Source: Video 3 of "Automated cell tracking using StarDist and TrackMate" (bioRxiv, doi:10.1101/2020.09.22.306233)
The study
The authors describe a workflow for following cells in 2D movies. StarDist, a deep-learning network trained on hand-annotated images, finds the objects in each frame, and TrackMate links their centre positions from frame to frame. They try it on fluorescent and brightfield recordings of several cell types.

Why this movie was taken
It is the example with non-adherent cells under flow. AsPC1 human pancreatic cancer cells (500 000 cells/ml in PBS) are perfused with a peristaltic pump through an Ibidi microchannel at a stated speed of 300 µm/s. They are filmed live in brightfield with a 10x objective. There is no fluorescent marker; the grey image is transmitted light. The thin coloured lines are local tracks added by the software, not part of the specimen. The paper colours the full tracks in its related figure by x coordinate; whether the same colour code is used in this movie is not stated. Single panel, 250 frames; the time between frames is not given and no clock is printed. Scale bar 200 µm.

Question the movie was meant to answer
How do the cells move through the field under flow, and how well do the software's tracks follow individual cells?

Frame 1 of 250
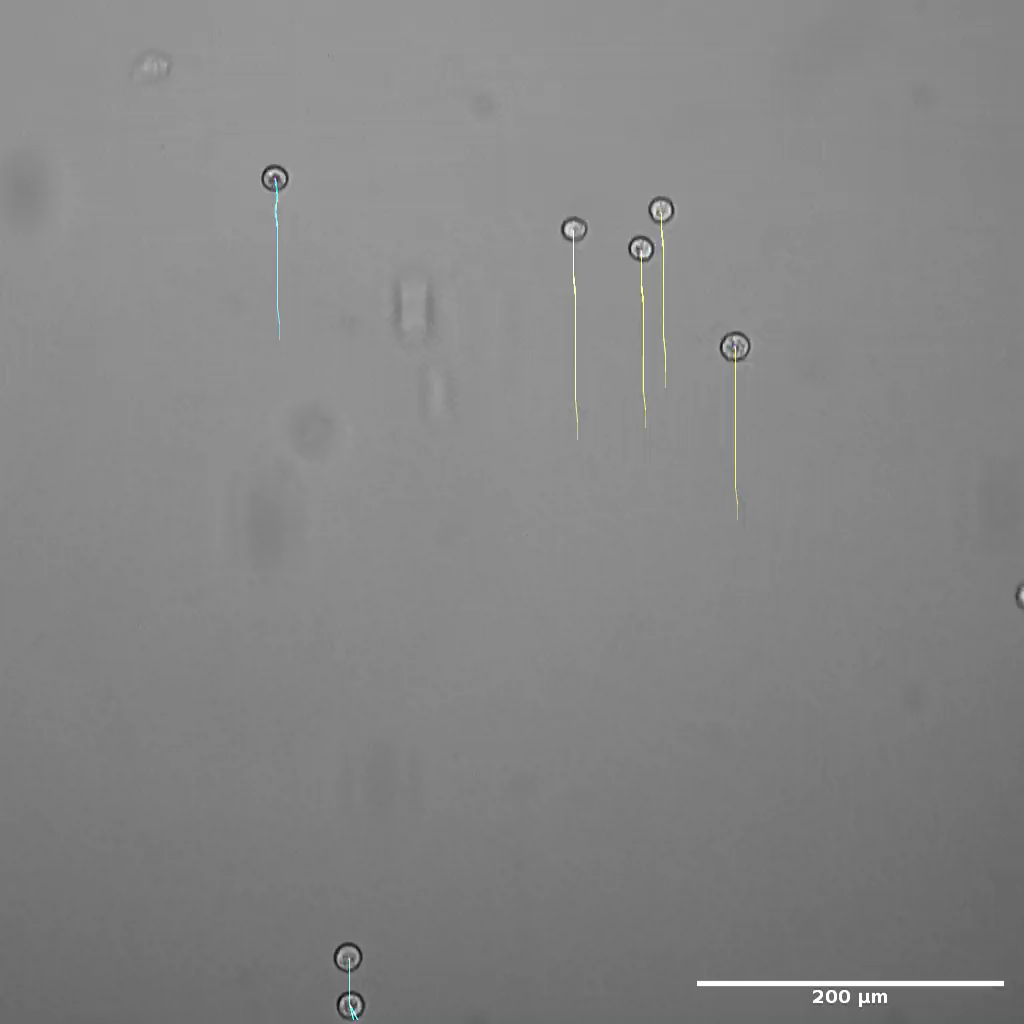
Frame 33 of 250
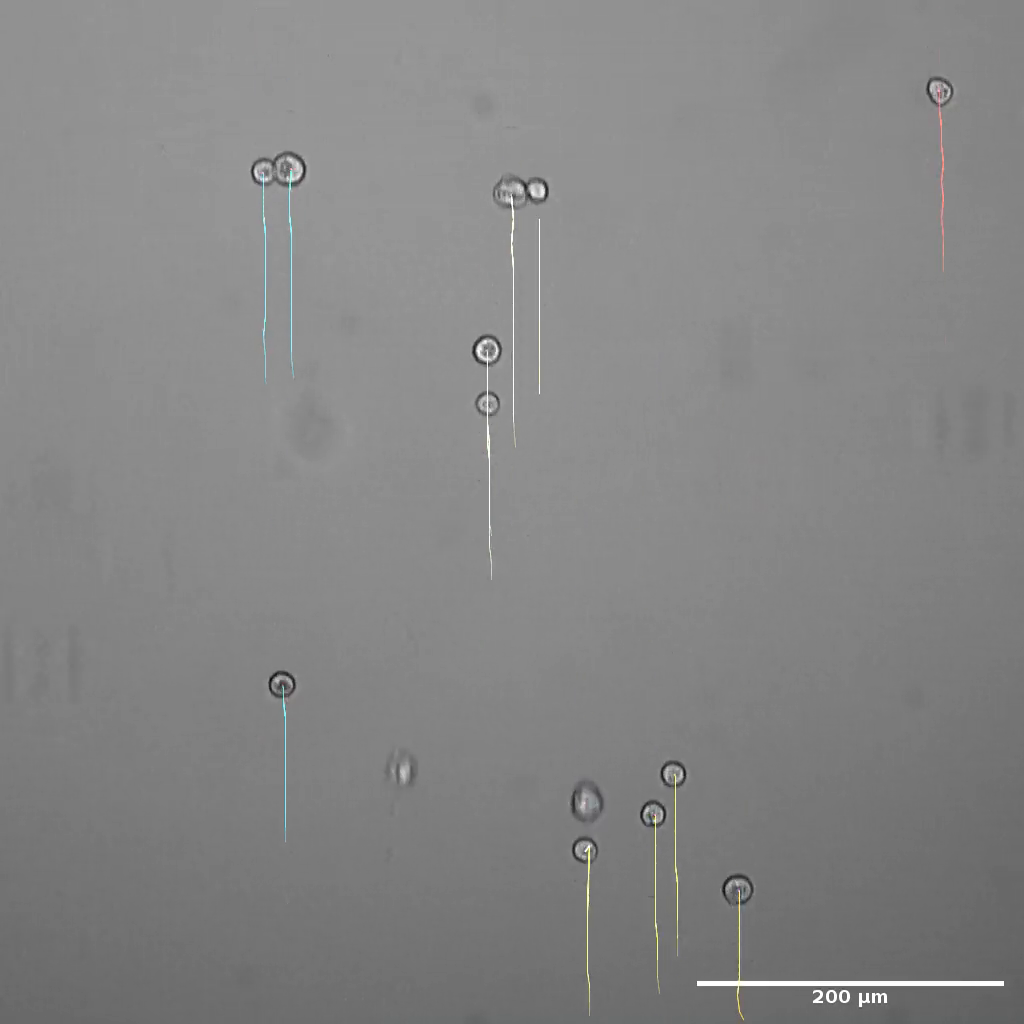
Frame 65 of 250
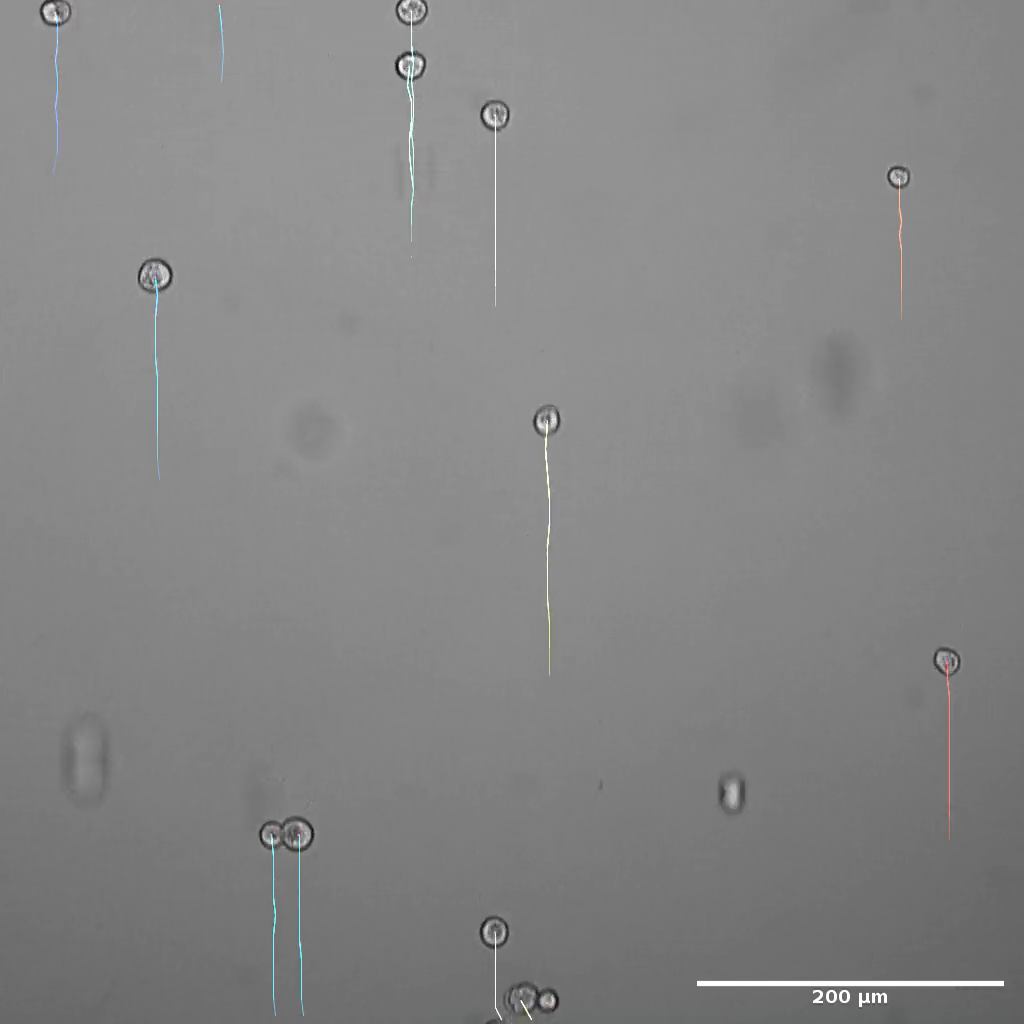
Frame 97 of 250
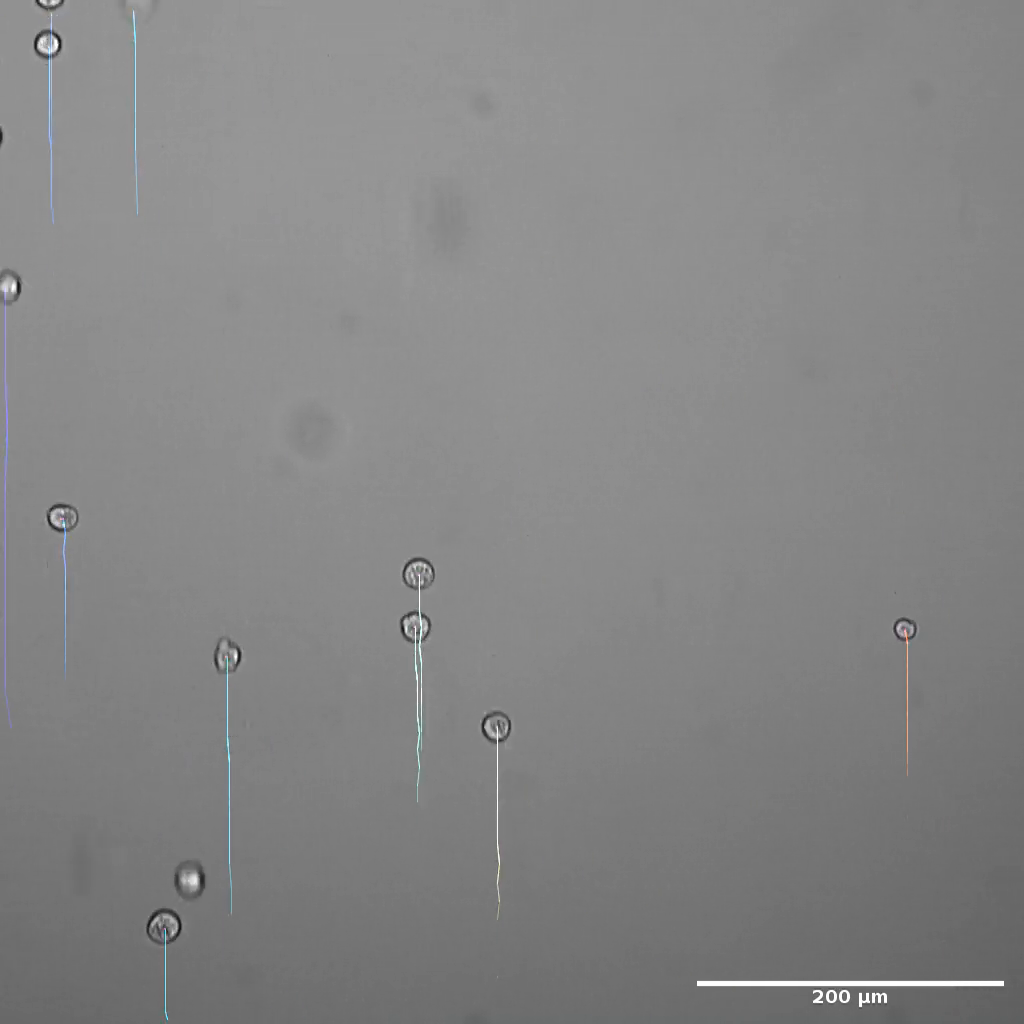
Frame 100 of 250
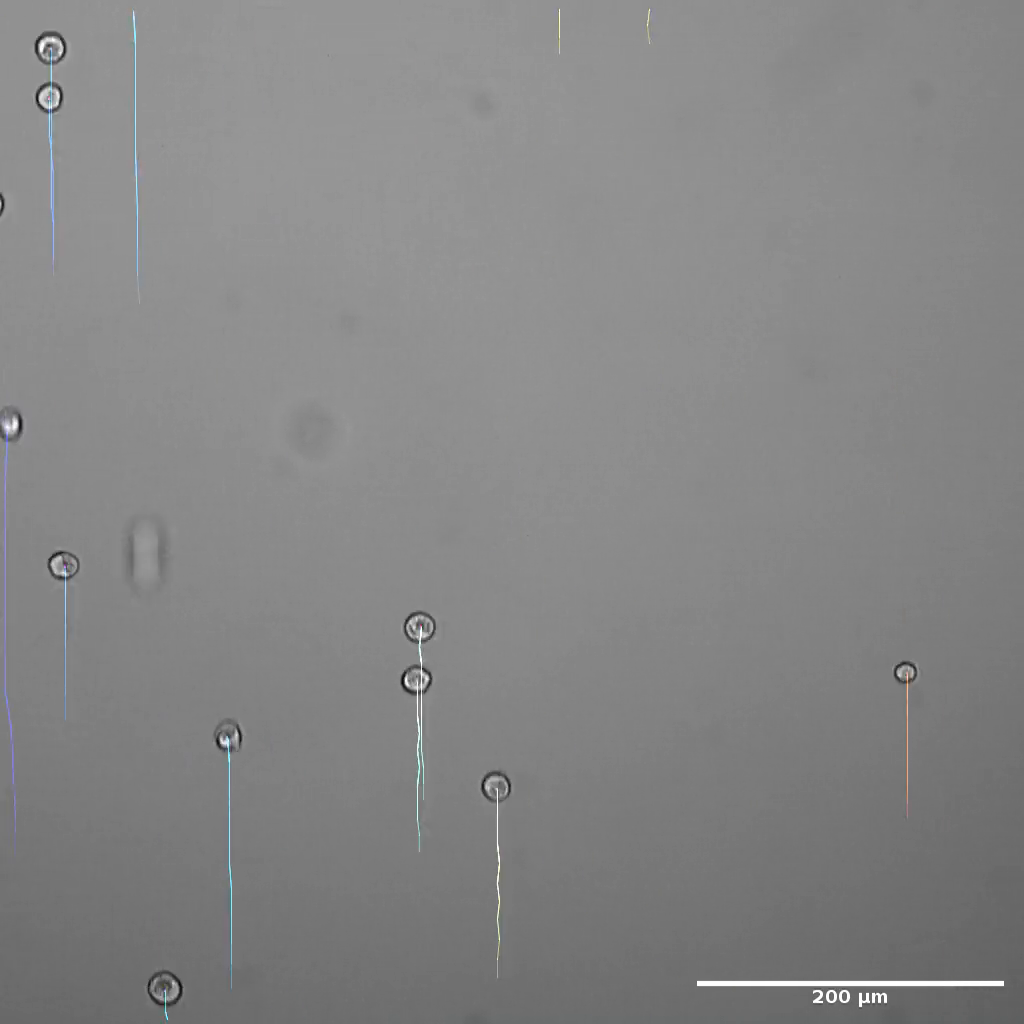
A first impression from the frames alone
Far too many in-line pairs, all at about two cell diameters. Frames: at least six pairs lie almost exactly on one streamline, mostly 29-37 µm apart and not touching. A seventh, staggered pair (107-165) is 31-35 µm apart. The notes treat each pair as incidental. With roughly 8-10 focused cells in a field about 670 µm wide, I estimate well under one such pair by chance among about 50 cells. Several pairs hold their spacing for 30-50 frames. Inference: something makes or stabilises pairs. Candidates are near-wall hydrodynamic pairing of rolling spheres, doublets sheared apart upstream, or an unseen elastic link such as a mucin or DNA strand or a membrane tether. One pair stretching to nearly 60 µm argues against a short rigid link there. Particle trains with preferred spacing are known in inertial microfluidics, but inertia should be weak here.

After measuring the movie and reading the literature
Flowing cancer cells travel in separated in-line pairs
In one short recording, ten of 40 tracked cancer cells drifting through a flow channel travelled as five single-file pairs about two cell widths apart, where chance placement predicts fewer than one such pair; what holds the pairs together was not tested.

What is missing comes first. No capture was filmed, the frame interval is unpublished, and there are no beads, flow-rate series or tether-cutting treatment. The cause of the pairing is therefore untested.

The pairs themselves are there. I retracked the movie without using the coloured lines and obtained 40 focused cells. Five pairs lie almost exactly along the flow, 29-35 µm apart; two are staggered, and another in-line pair leaves the field at frame 1. Random or shuffled placement gives 0.2-0.4 in-line pairs and never five in 15,000 draws; staggered pairs alone are not in excess.

Partners keep company. Mean speeds agree within 0.12 µm/frame in seven of seven pairs, against a median difference of 1.5 between other cells and 8.5% of random slow-layer pairs matching that well. Choosing cells that stay close favours matched speeds, so this supports the placement test without being independent of it. The gaps are bounded, not fixed: they range over 1.3-9.5 µm.

The cells also turn over. Their texture recurs every 10.7 frames (median, 34 of 40 cells), and in six of seven pairs each cell makes about three to five turns. A strand anchored to the surfaces should wind up, which is not seen; a slipping or pole-anchored one is not excluded.

One pair, the one reported as stretching to nearly 60 µm, narrowed to 26 µm and then opened to about 55 µm while a touching doublet passed beside it. The timing suggests coupling through the fluid and argues against a short stiff link, but it is one event.

Some results count against a simple catch-up story. The upstream cell is larger in six of seven pairs, p=0.125, and by eye the order in Fig. 2F is mixed. Size barely predicts speed among 21 unpaired cells (p=0.08). In Fig. 2F, a training still from the same dataset, alignment repeats (6 pairs vs about 1.5 expected; 4 at the movie's stricter cut), but five of the six are 21-26 µm apart, so two diameters is not a fixed distance.

My best reading, at about 55%, is viscous pairing of near-wall cells; doublets separated upstream are the main rival. The source does not mention pairing in the text I read or in Fig. 2. The nearest paper opened, PMC10807000, simulates such pairs with more inertia and confinement. What is left as new is the case, a few pairs of living cells in a wide, slow channel, not the kind of behaviour.

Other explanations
1) Doublets that came apart upstream, leaving two free cells in one lane (about 25%; compatible with later fluid coupling). For: two touching side-by-side doublets are present; the nulls cannot separate common origin from attraction. Against: partners of unequal size would be expected to drift apart unless coupled (inference).
2) Invisible elastic tether (about 10%). For: bounded gap and matched speeds. Against: no strand visible in track-free frame 250, two pairs only, and brightfield can miss a thin one; a strand anchored to the cell surface would wind roughly 50 µm per turn, but no progressive shortening is seen over 3-5 turns in 6 pairs; one pair opened to about 55 µm. A soft, slipping or pole-anchored tether is not excluded.
3) Inertial pairing (about 5%). If 300 µm/s is the speed of this layer, the shear rate is near 30/s and the particle Reynolds number near 0.002. Conditional arithmetic, as the frame interval is not published.
4) Chance (about 2%): a check, but one 250-frame clip.
5) Display artefact: excluded for the pairs in frame 250, which carries no tracks.
Other or mixed causes about 3%.

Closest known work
PMC10807000 (opened in passages), nearest. Same: in simulation, pairs on one side of a channel reach a finite, oscillating gap; a lagging particle can catch up; its introduction says equal particles do not form linear pairs and credits the spring-like force to viscous particle-particle and particle-wall interactions (citing Hood and Roper, and Lee et al. for reversing streamlines). Differs: channel Reynolds number 10, confinement 0.4, softness varied. Left as new: the description of such pairs among 40 living tumour cells in a wide, slow channel; not a new mechanism.
PMC3281875 (opened in passages): flow around a tumour cell beside an adherent leukocyte. Same: near-wall cell-cell fluid effects. Differs: one partner is stuck; no freely moving pairs in the passages read.
PMC9796797 (not opened; search result): particle spacing in viscoelastic liquid at the channel centreline.
All ten searches were used; they recovered no wall-trajectory theory, so prior work may have been missed.

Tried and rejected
Threshold segmentation missed many ring-shaped cells; replaced by ring templates. One run returned no output, one crashed on a stray line; both rerun. Once-per-turn change of the gap was tried as a tether test and rejected: 0.38-0.71 µm in 4 in-line or staggered pairs and ≤0.05 in 3, but touching doublets show only 0.75-0.99 µm, so it does not discriminate. Partners' rotation periods are often equal, and similar to those of single cells, so I no longer say that they rotate independently. Rotation is unresolved in cell 37, so the 229-250 pair is not rotation evidence. Size order in Fig. 2F was only looked at, not measured; by eye it is mixed, with at least two pairs having the smaller cell upstream.

